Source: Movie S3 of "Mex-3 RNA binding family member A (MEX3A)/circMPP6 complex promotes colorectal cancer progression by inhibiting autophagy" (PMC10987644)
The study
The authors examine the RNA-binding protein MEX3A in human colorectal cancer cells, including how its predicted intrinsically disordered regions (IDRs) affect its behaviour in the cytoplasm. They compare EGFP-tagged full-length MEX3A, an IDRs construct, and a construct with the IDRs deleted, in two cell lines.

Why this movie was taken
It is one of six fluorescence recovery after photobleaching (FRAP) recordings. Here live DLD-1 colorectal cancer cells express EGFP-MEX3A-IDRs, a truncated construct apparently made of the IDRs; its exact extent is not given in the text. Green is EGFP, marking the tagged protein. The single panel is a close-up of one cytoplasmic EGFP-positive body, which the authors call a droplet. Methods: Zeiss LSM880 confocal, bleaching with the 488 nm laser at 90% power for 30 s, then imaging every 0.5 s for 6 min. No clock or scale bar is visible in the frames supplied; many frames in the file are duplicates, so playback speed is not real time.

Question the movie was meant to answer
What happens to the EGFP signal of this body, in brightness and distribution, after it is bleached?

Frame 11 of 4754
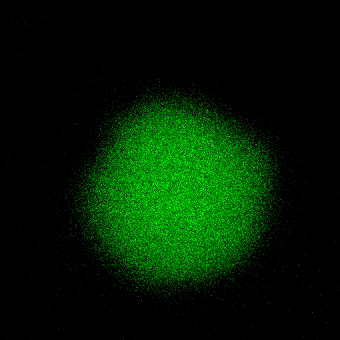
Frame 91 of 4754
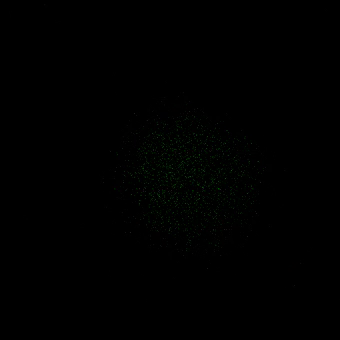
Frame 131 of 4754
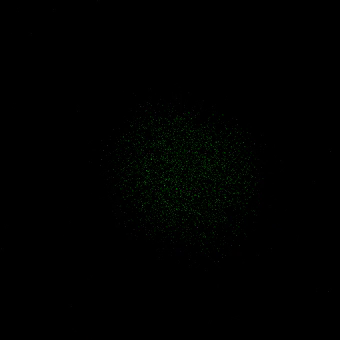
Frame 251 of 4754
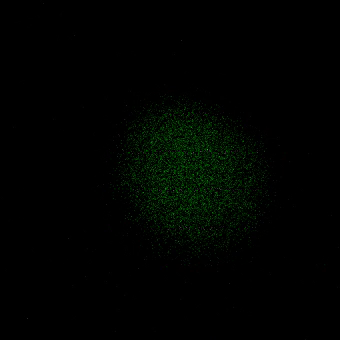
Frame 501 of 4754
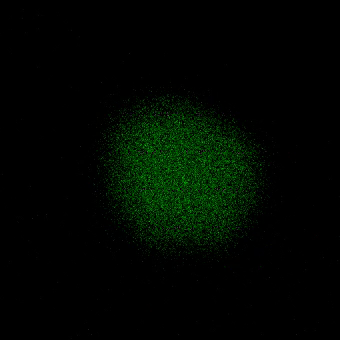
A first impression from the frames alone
The glowing section halves across the bleach and regrows more slowly than the brightness returns. Frames: between 11 and 91-131 the section falls to about half its area. It passes 60% only after frame 251, regains its original area near frame 3571 and ends about 8-9% larger. The centre reaches three quarters by frame 1771 and is nearly level by 3571, so area and brightness run on different clocks. The edge moves out even relative to the body's own brightness, so dimness alone is not the cause. Inference: the 30 s, 90% laser exposure may heat or photodamage the body and partly dissolve or compact it, after which it re-forms. Part of the 'recovery' would then be re-condensation of material, not exchange at steady state, which is what simple FRAP fits assume. If the loss were isotropic, half the area would mean about one third of the volume. A focus jump during the bleach followed by slow return is the main rival.

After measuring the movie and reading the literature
Glowing body looks smaller after bleaching, cause unclear
In this one movie the glow that returned after bleaching first filled only about 55-65% of the body's original area once brightness effects were corrected, and took minutes to regain full size, but the recording cannot tell a body that shrank from one imaged differently or refilled late at its rim.

The cause cannot be tested here: it needs a second, unbleached label, z-stacks or a laser-dose series. What can be checked is whether the visible section of a MEX3A-IDRs body really halves across the bleach.

The raw observation is there. With a contour at half of each frame's own peak, S3 falls to 0.41 of its pre-bleach area at frame 97, is 0.61 at 481 and ends at 1.09, passing its starting area near frame 3569. But one half is inflated. Pixel noise stops growing with brightness, the mark of a compressed scale that makes the bright pre-bleach body look wider, and video colour coding erodes the dim rim. Corrected areas are 0.55 at frame 97, 0.66 at 241 and 0.68 at 481. A pre-bleach image dimmed to the same brightness still measures 0.79-0.92 where S3 measures 0.56. So a narrowing of the visible signal remains.

It is not general. Against the dimmed control it is clear in 2 of 5 measurable bodies (S1, S3), marginal in S5 and not established in S2 and S4; S6 is too dim. Area lags brightness in 3 of 5 and leads it in 2 of 5, so separate clocks are not a rule.

What narrowed is unseen, because only unbleached EGFP glows. The body is about 0.9 um wide, near the resolution limit in depth, and all five bodies jump across the bleach. Yet the largest jump, S4, goes with little shrinkage, which counts against movement as the cause. A defocused sphere fits S3 worse than a smaller one of about 0.8 of the radius, although this depends on assumed optics. A smaller sphere and an unchanged one with a dark shell look alike. Dissolution by simple heating is awkward, since the paper's purified protein clouds on warming; photodamage is not excluded. My leading guess, changed imaging of a moving body, stands at only about 35%; re-condensation at about 15%.

The source paper shows a smaller section at 1.5 min in Fig. 2f without plotting or discussing size; Fig. S3b could not be opened. Its 90% recovery is close to the whole-field signal of this movie (0.89), which includes area growth; core brightness returns to about 0.81. That caution about one movie is the useful residue. The nearest opened work, local heating that shrinks condensates partly reversibly (PMC13716000), is already published.

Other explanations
1. Residual image processing (Airyscan filtering, black level, video coding) as the main cause of S3, about 25%. For: early area rises with brightness in 5 of 5 bodies, and most of the S2 and S4 effect is explained this way. Against: S1 and S3 exceed even the extreme simulated offset. The processing settings are unknown.
2. Unchanged body with a shell that stays dark longer, about 20%. Gives the same section as a smaller sphere. Against: exchange from cytosol should normally refill the rim first (inference).
3. Laser dissolves or compacts the body, which then re-forms (first reader), about 15-20%. For: S3 profiles fit a sphere of about 0.8 of the original radius, about half the volume; whole-field signal (0.89) ends above core brightness (0.81). Against: body size is unseen because the only label is bleached; two bodies given the same stated bleach (S2, S4) show no established shrinkage; the paper's purified MEX3A turns cloudy on warming from 4 to 37 C, so simple heating should favour condensation (inference; photodamage is not covered).
Percentages are judgement, not fits.

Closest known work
Nearest, PMC13716000 (passages opened): infrared heating shrinks PFKL-mEGFP condensates in cells from 0.89 to 0.60 um2, partly reversing to 0.67. Same: area loss and partial regrowth. Different: deliberate infrared heating, label not bleached, so size is really seen. Left as new: only that a visible section can shrink and regrow during whole-body FRAP, here in 2 of 5 bodies, cause unknown.
PMC13645380 (passages opened): full-droplet FRAP theory with fixed radius and equilibrium profile, the assumption in question.
PMC4169462 (abstract only): GFP photoswitching artefacts in FRAP; brightness, not size.
PMC9758202 (abstract only): classical FRAP does not establish phase separation; abstract does not address apparent size.
PMC10987644: source.
Seven searches found no report of this in FRAP; not exhaustive.

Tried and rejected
Dimness or black-level clipping alone: too small for S1 and S3, sufficient for S2 and S4, marginal for S5. Saturation or duplicate frames: negligible. One universal area-brightness curve: rejected, movies differ. Sideways jump as predictor of shrinkage: came out against it. One-sided edge loss as evidence of movement: dropped, since shift plus shrinkage gives the same. Pure defocus of a sphere: disfavoured but model-dependent. Area-brightness fluctuations as focus test: negative in 5 of 5, which speaks against focus jitter, but peak-based thresholds bias it, so not relied on. 'Area always slower than brightness': reversed in 2 of 5.

